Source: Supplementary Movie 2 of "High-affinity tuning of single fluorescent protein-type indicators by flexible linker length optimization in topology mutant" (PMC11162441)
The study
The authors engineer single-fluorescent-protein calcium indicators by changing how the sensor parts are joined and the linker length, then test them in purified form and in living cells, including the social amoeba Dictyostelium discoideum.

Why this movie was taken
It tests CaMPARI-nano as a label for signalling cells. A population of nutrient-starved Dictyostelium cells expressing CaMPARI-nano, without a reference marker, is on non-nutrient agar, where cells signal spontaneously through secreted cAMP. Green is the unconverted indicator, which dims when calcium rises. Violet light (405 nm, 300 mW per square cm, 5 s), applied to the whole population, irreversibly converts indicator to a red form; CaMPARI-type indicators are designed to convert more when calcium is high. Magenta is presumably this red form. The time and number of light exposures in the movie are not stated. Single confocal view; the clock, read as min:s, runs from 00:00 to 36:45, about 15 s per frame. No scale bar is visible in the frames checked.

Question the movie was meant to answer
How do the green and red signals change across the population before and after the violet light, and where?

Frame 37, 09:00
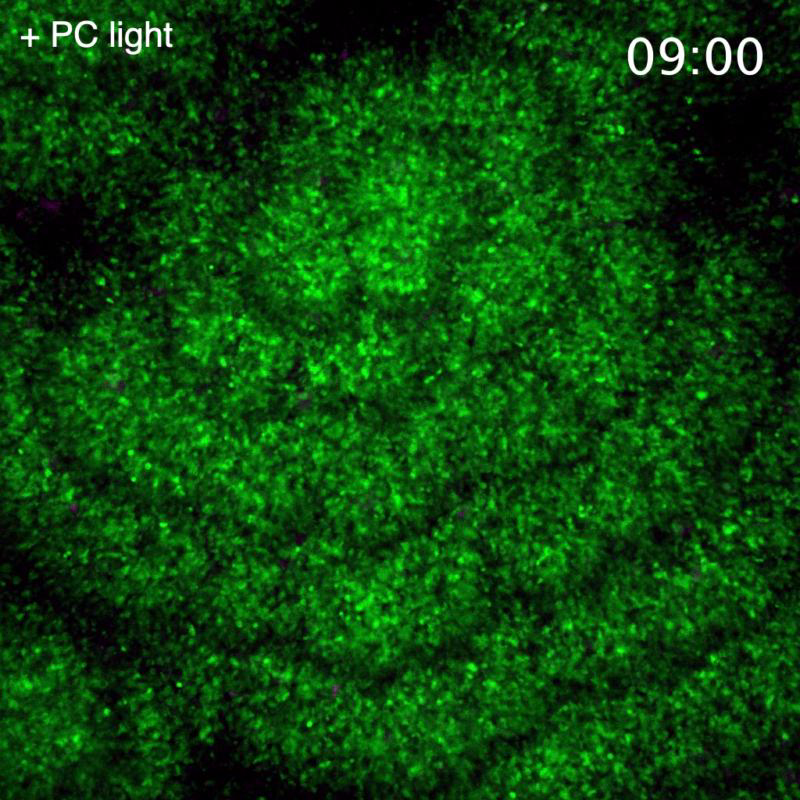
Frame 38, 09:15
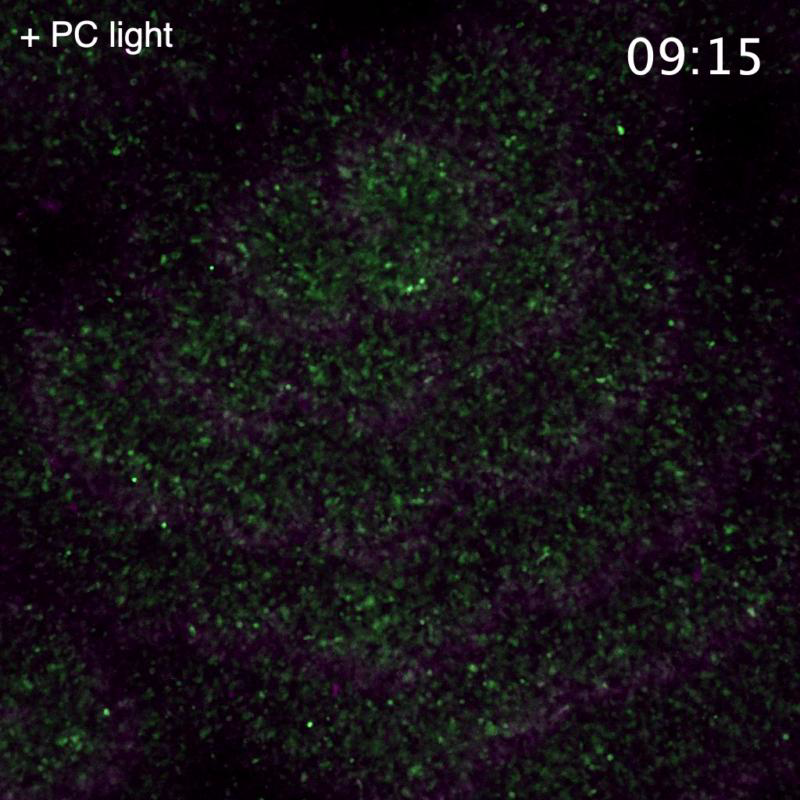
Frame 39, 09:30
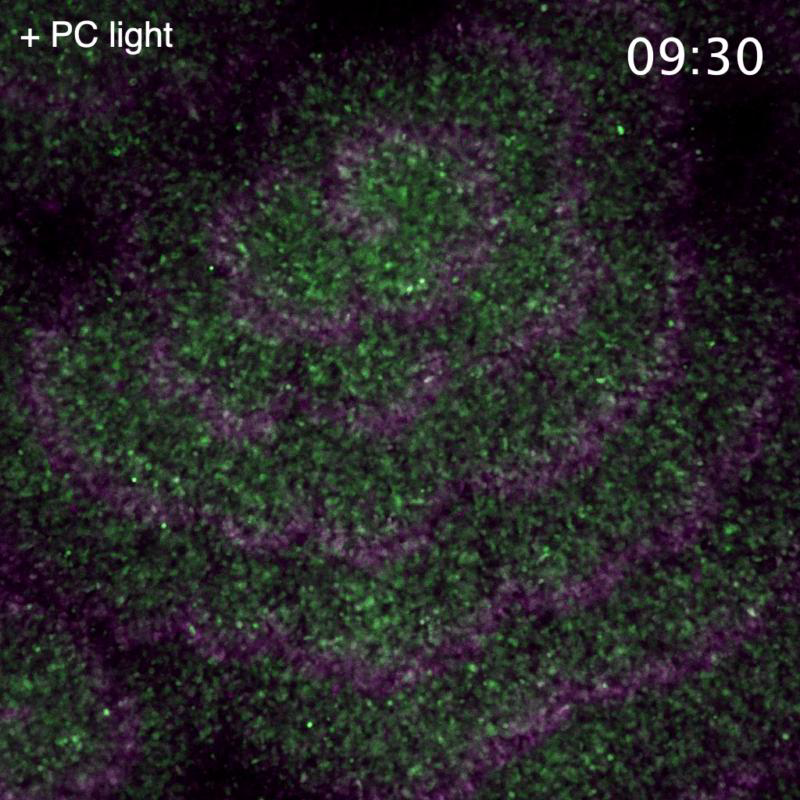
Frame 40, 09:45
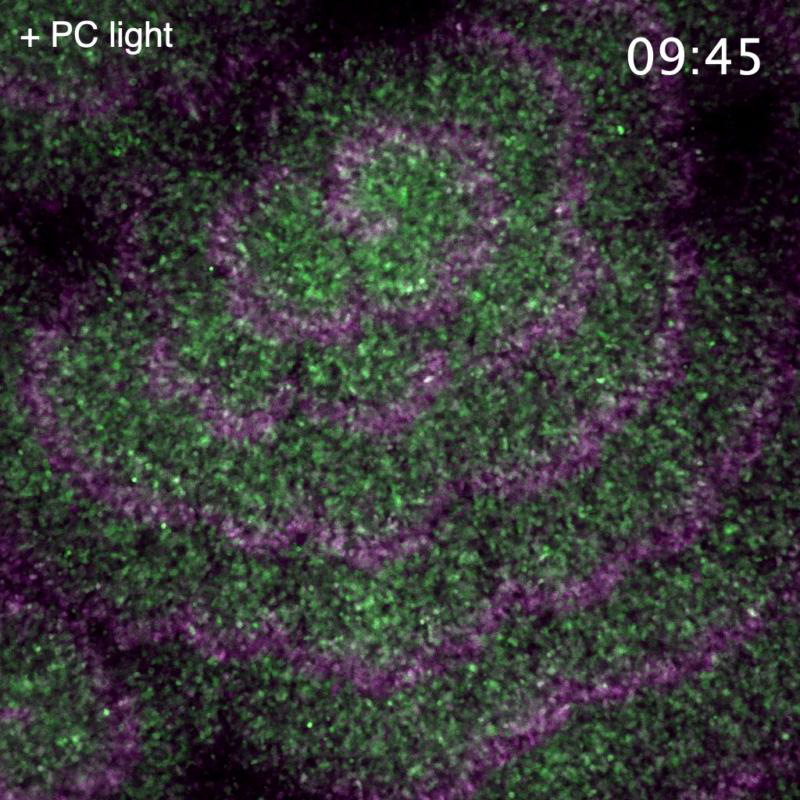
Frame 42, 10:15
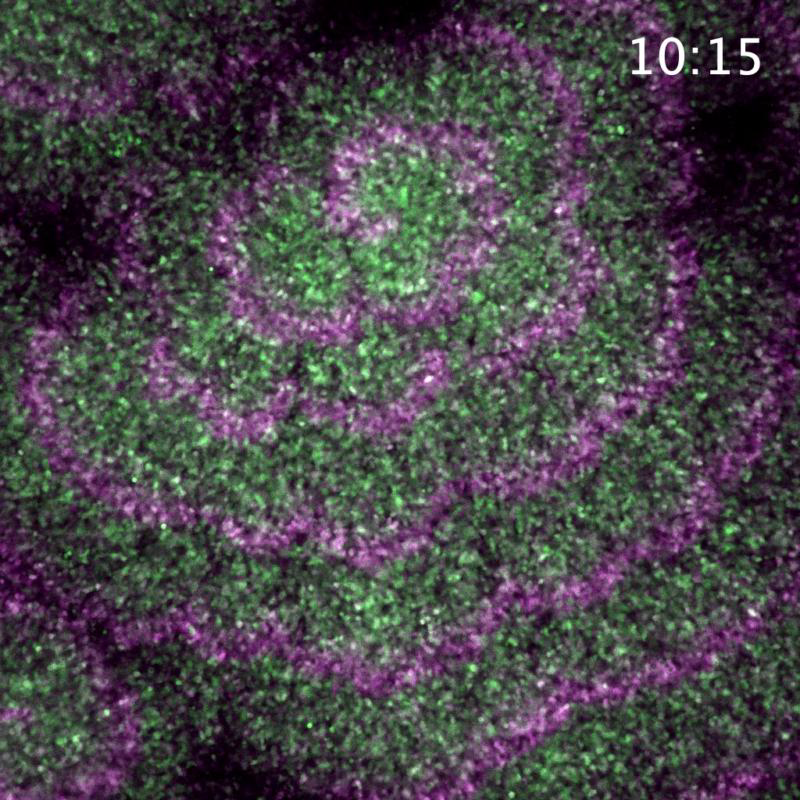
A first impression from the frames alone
One brief violet exposure ends a rotating calcium spiral and leaves many separate pacemakers. Seen: before the light a single arm turned about every 4 min 15 s. After it, no spreading wave appeared for about 5 minutes. Closed rings then opened at several sites, and no rotating arm returned through three rounds. Established: a spiral persists only while its tip keeps meeting recovered cells, so putting every cell in the same phase removes it. Inference: the recording light may have reset the whole lawn, through a calcium rise, a stress response or an effect on cAMP relay. If so, taking the snapshot perturbs the system it records, and a harmless-seeming pulse could be a tool to erase spirals.

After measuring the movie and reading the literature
Violet labelling flash wipes out amoebae's spiral calcium waves
In the one movie with a labelling flash, the amoebae's rotating calcium waves vanished right after a few seconds of violet light, and about five and a half minutes later separate pacemaker rings with nearly twice the period took over, which suggests, without a control yet, that the flash reset the system it was recording.

This rests on one flash in one lawn. No unlit or indicator-free lawn, second reporter or repeat exists in the paper's movies, so what follows the flash is seen, and why is inferred.

Starving Dictyostelium cells relay pulses of cAMP, and calcium rises as each pulse passes. Here the waves first came from rotating arms turning every 4.25 min, probably a counter-rotating pair rather than the single arm first described.

At 09:00 the lawn was flashed with violet light to convert the indicator. The flash recorded the waves well: red stripes match the calcium stripes just before (r=0.82). The waves themselves did not survive. Every inner pixel with a measured last wave was due to fire again by frame 58; under 0.4% showed activity in frames 41-57, against 21% before. About 5.5 min after the flash, discs opened at some ten clear sites, became rings and collided. When a patch fired hardly depended on its earlier phase (rho 0.06). Three rounds followed, the first two 8 min apart, with three leading sites recurring and no clear rotation, though round 3 is irregular near the old core.

Why? Both colours fell to about a fifth of their later level and recovered over 34-47 s. The indicator dims when calcium rises, and the paper's forced cAMP response has similar depth and decay. The dimming also follows the wave cycle: just-fired cells dimmed less than cells nearly ready to fire, in 31 of 31 blocks for green and 27 of 31 for red, where the effect is small; flipped phase maps abolish it. UV is reported to switch CaMPARI bright, not dark. I infer a lawn-wide calcium response that left cells refractory together and erased the cores.

Against this: residual green also depends on brightness, so display offset contributes; green recovers faster than the forced response; cells caught within their wave do not dim least; and the silence outlasts one old period. Temporary damage to relay is the main rival and may coexist.

Unflashed lawns in Movie 1 keep arcs or spirals for 13 min, one imaged at 405 nm.

The paper's Fig. 3c plots the altered waves but blanks the flash and does not comment. The nearest paper I opened used local optogenetic cAMP pulses to create spirals. Erasing spirals with global cAMP is, from memory, known; I did not find a plain conversion flash doing it. Decisive tests: unlit sister lawns, indicator-free cells, an independent calcium or cAMP reporter, dose steps, half-field light.

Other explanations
1. Light blocks relay or excitability for minutes (photodamage, oxidative or acid stress) without firing cells; dimming is photophysics or pH. For: silence longer than one period, slower pacing, violet toxicity (general knowledge). Against: phase-dependent dimming; later waves of normal depth (0.57 and 0.52 vs 0.55), though depth does not measure relay. About 30%; may coexist.
2. Spontaneous spiral-to-ring change. Against: coincides with the flash across the whole field. For: no unlit lawn of the same age; one event. About 5%.
3. Waves continued unseen. Against: green back to about 0.86 of plateau by frame 42 with no moving dips for four minutes; restart ignores earlier phase. <2%.
4. Splice or long unrecorded gap. Against: clock continuous; red stripes match frame-37 dips (r=0.82). About 3%. A short gap cannot be excluded.
5. The indicator absorbs the light and perturbs the cell. Untested; compatible with the main reading.
6. Phase-dependent dimming reflects indicator state or display offset. For: brightness affects the residual; red/green match is approximate (0.93-1.04 vs 0.97-1.00). Against: same sign in 4 of 4 brightness bins; pre-light green is flat (1.03-1.09) over phases 5-12 while the residual falls 0.257 to 0.183. About 20% that it explains most of the effect.

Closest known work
Nearest opened: PMC10027319 (passages). Light-driven cAMP pulses to small patches of Dictyostelium make circular waves and break them into spirals; tip period 5.5 to 3.5 min. Same: light changes wave pattern. Differs: local light, engineered cyclase, spirals created not erased. Left as new: a whole-field conversion flash, no engineered cyclase, followed by loss of spirals, and dimming that follows wave phase.
Nearest in outcome, NOT opened: Lee, Goldstein and Cox, PRL 2001, "Resetting wave forms in Dictyostelium territories", recalled and not found by search; as recalled, global cAMP returned spirals to circles. A lead, not a test.
Opened, passages: PMC6408547 (model of target centres; no light reset found); PMC6202339 (UV switches CaMPARI bright; neurons and zebrafish); PMC4643012 (keyword search for resetting, no match).
Abstract only: PMC11829771 (light-driven cyclase sets cAMP frequency); PMC6277892 (global light against arrhythmia in optogenetic mouse hearts); PMC9300675 (Dictyostelium calcium waves and mechanical responses).

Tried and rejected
Phase-singularity counting: too noisy. Automatic source count: inflated by edges and noise, unusable in round 3. Stripe vs between-stripe dimming looked nearly uniform (0.19 vs 0.22), which by itself favoured plain photophysics; only finer phase bins showed the effect. Two-component fit to red recovery failed to converge sensibly. Autocorrelation of Movie 1 panels gave no usable period. Searches for violet-light effects on Dictyostelium signalling found nothing close.

